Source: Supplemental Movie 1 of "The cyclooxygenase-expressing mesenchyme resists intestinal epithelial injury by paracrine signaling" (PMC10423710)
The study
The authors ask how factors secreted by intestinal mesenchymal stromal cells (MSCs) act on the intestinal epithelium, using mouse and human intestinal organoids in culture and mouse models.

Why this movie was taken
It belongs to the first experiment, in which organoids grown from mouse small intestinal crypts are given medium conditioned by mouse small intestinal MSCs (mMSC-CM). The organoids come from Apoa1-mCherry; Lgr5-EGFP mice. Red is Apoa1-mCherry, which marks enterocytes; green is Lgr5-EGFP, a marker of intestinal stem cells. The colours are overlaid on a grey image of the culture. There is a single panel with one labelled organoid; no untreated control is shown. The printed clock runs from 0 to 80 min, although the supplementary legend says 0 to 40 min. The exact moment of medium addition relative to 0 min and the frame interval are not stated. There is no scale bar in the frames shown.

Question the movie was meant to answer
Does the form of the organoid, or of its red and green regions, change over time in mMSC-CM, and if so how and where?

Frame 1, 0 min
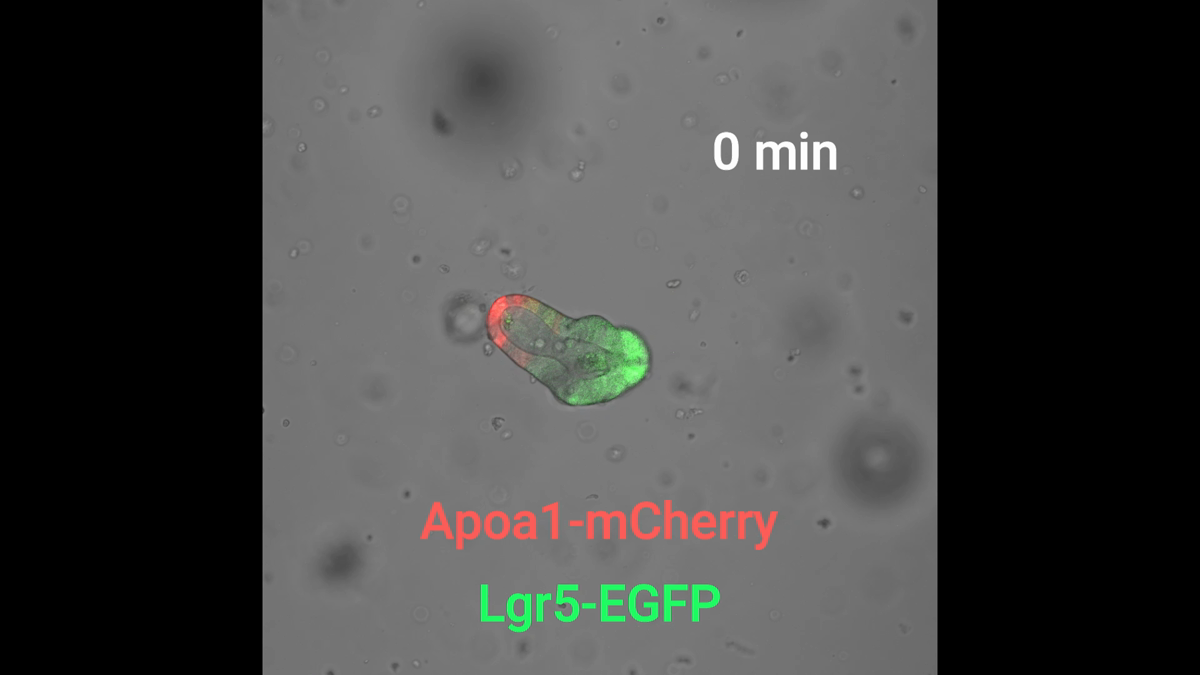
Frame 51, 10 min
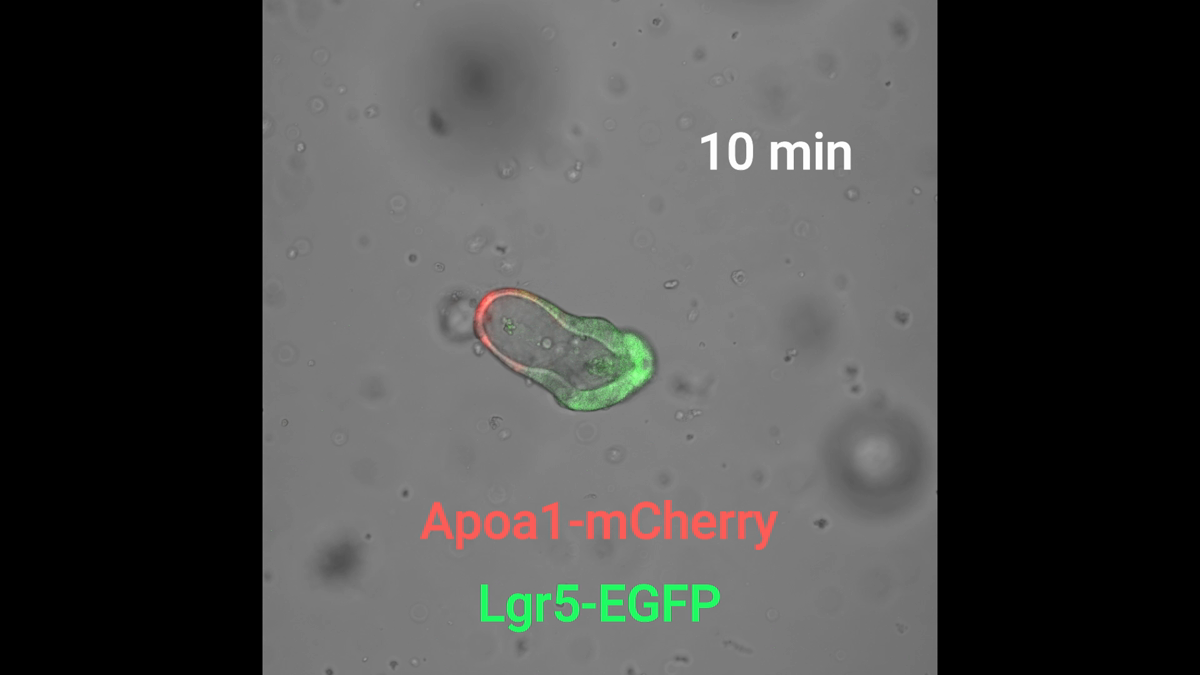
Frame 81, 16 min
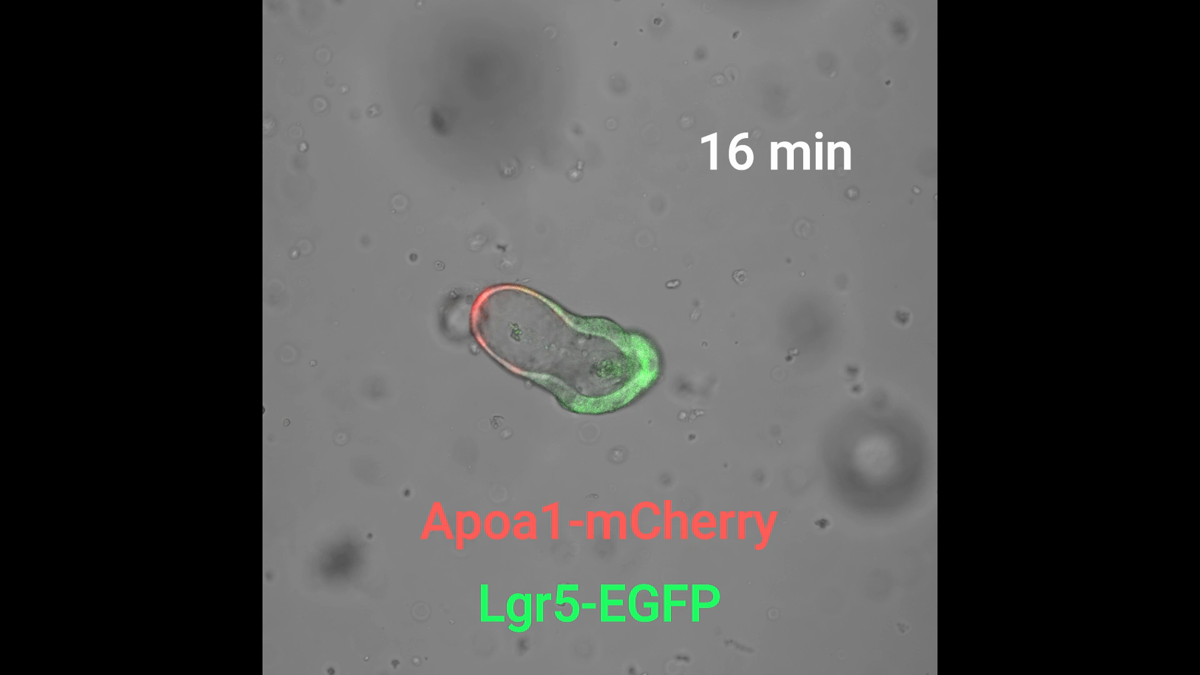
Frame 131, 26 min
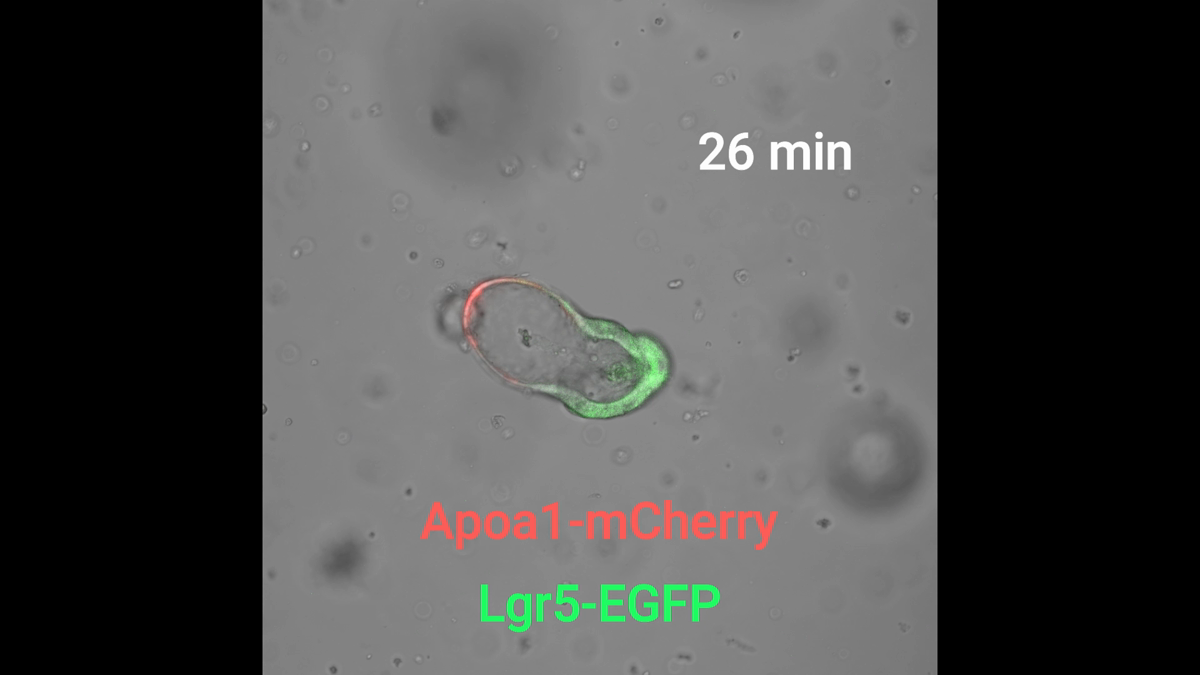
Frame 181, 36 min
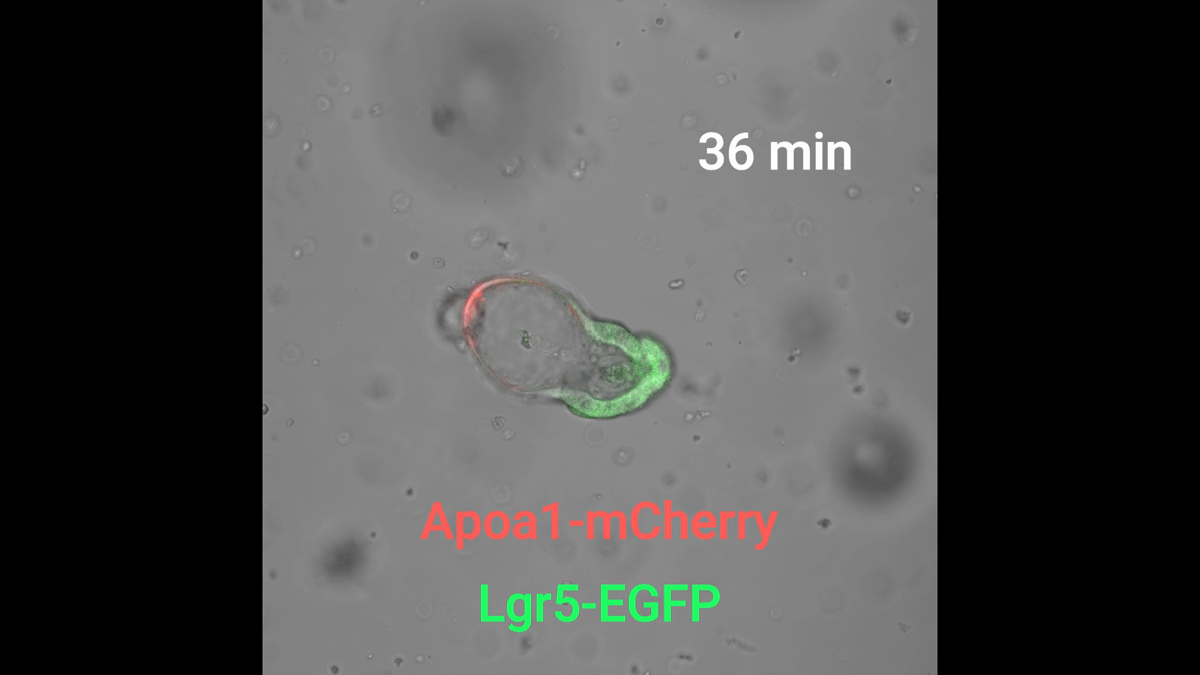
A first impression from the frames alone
Fast luminal swelling under mMSC-CM, already under way within the first 2 min. Seen: the enterocyte lumen widens between 0 and 2 min and keeps growing smoothly. The crypt slit opens into a broad cavity, and much of the new lumen comes from wall thinning rather than added outline. Established: minutes are too short for growth or differentiation, and cAMP-driven CFTR secretion (for example through prostaglandin E2 and EP4) swells intestinal organoids. Inference: a stromal secreted factor drives rapid net fluid entry, by secretion, reduced absorption or both. The lack of any visible lag suggests either a very fast signal, addition before 0 min, or swelling that was already in progress.

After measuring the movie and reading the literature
Gut organoid inflates within minutes of stromal medium
In this movie one mouse gut organoid in medium from gut stromal cells swells from the first 2-minute image; this rapid swelling is the paper's own main result, which its other experiments trace to prostaglandin E2 and the CFTR channel.

What cannot be tested comes first. The movie shows one organoid, with no control and no images before 0 min, so it cannot show that the medium causes the swelling or how soon after addition it starts. Those tests exist only in the source paper's other experiments.

What is seen: the organoid is a hollow bag with a red enterocyte end and a green crypt end. The file contains 41 real images, each repeated ten times, so 2 min is the finest interval. The outlined area rises 4% in the first step and by a nearly even amount until 18 min, reaching 1.19 times the start at 10 min and 1.59 at 28 min. At the enterocyte end the gap between walls grows from 37 to 42 px in the first step and to 79 px by 20 min, while one wall thins from about 12 to 3 px. The crypt outline changes by at most 1 px over the first 4 min in all 12 line and threshold settings, then widens; its cavity is clear by 12 min.

What goes against the first reader: added outline, not wall thinning, gives the larger share of new lumen. Thinning supplies about 28-39% up to 16 min, depending on the mask, and little later. Growth has one double-sized, unexplained step at 18-20 min. Crypt opening is not plain in the second organoid, in Fig. 1A. Brightness, focus and sharpness change during the movie, but debris moves only a few pixels and together, while opposite walls separate at one end first.

Cause: the paper reports rapid swelling, cites this movie, and plots mouse area at about 123% at 10 min against a flat control. CFTR and PKA inhibitors, EP4 antagonist, COX inhibitors and COX deletion in stromal cells block or reduce it; PGE2 alone reproduces it; L-cell medium does not. That the same chain acts in this organoid is inference, but likely. A possible part for reduced absorption is untested. The supplementary pictures of this experiment could not be opened; only their legends were read.

Earlier work already shows PGE2 swelling human organoids through CFTR. Another paper uses PGE to inflate mouse organoids, opening bulged but not budded crypts. What remains new is a small regional time course in one organoid, which wall softness could explain.

Later shrinkages at 40-46 and 66 min lie outside this finding.

Verdict: a real observation with the right explanation, and the source paper's central reported result.

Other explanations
1. Osmotic or medium-change swelling: for the PGE2 assay the medium was conditioned in serum-free DMEM, unlike the organoid medium. Against: L-cell medium does not swell organoids and CFTR, EP4 and COX blocks abolish or reduce it. About 4% as main cause.
2. Swelling already in progress before addition: the movie cannot exclude it (no baseline); the paper's controls stay near 100%. About 4%.
3. Focus, stage drift or display scaling: present but small; does not move opposite walls apart at one end only. Under 1% as main cause.
4. Growth or differentiation: too fast (established knowledge). Under 1%.
5. Reduced absorption adding to secretion: possible contributor, untested, not exclusive with the best explanation.

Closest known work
Nearest: PMC10423710 (opened; source): same swelling, same cause, with controls and inhibitors. Left as new: only the 2-min, region-by-region course in one organoid.
PMC5101536 (opened): PGE2 gives rapid, continuous swelling of human intestinal organoids, dependent on chloride, CFTR and other transporters; forskolin response linear to 30 min, heterogeneous later. Differs: human, pure PGE2, no stromal medium or reporters.
PMC11999871 (opened): PGE inflates mouse intestinal organoid lumens; bulged crypts open, budded crypts do not. Differs: crypt mechanics, treatments of 2 h or more. It already offers an account of why the crypt opens in one organoid and not in another.
PMC10937908 (abstract only): CFTR-dependent swelling measurement.

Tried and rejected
A strict colour threshold broke at the lower neck and after 16 min, so a lenient one was used; the wall share differs between them (28% versus 39%) and both are given. Phase correlation on background patches failed in two regions, so single debris pieces were tracked. A grey-rim ray measure lost the rim on some rays and is not used. Focus drift, stage drift and duplicated frames were rejected as the cause. A refocus at 18-20 min was tested and not supported. Lag relative to medium addition cannot be tested.

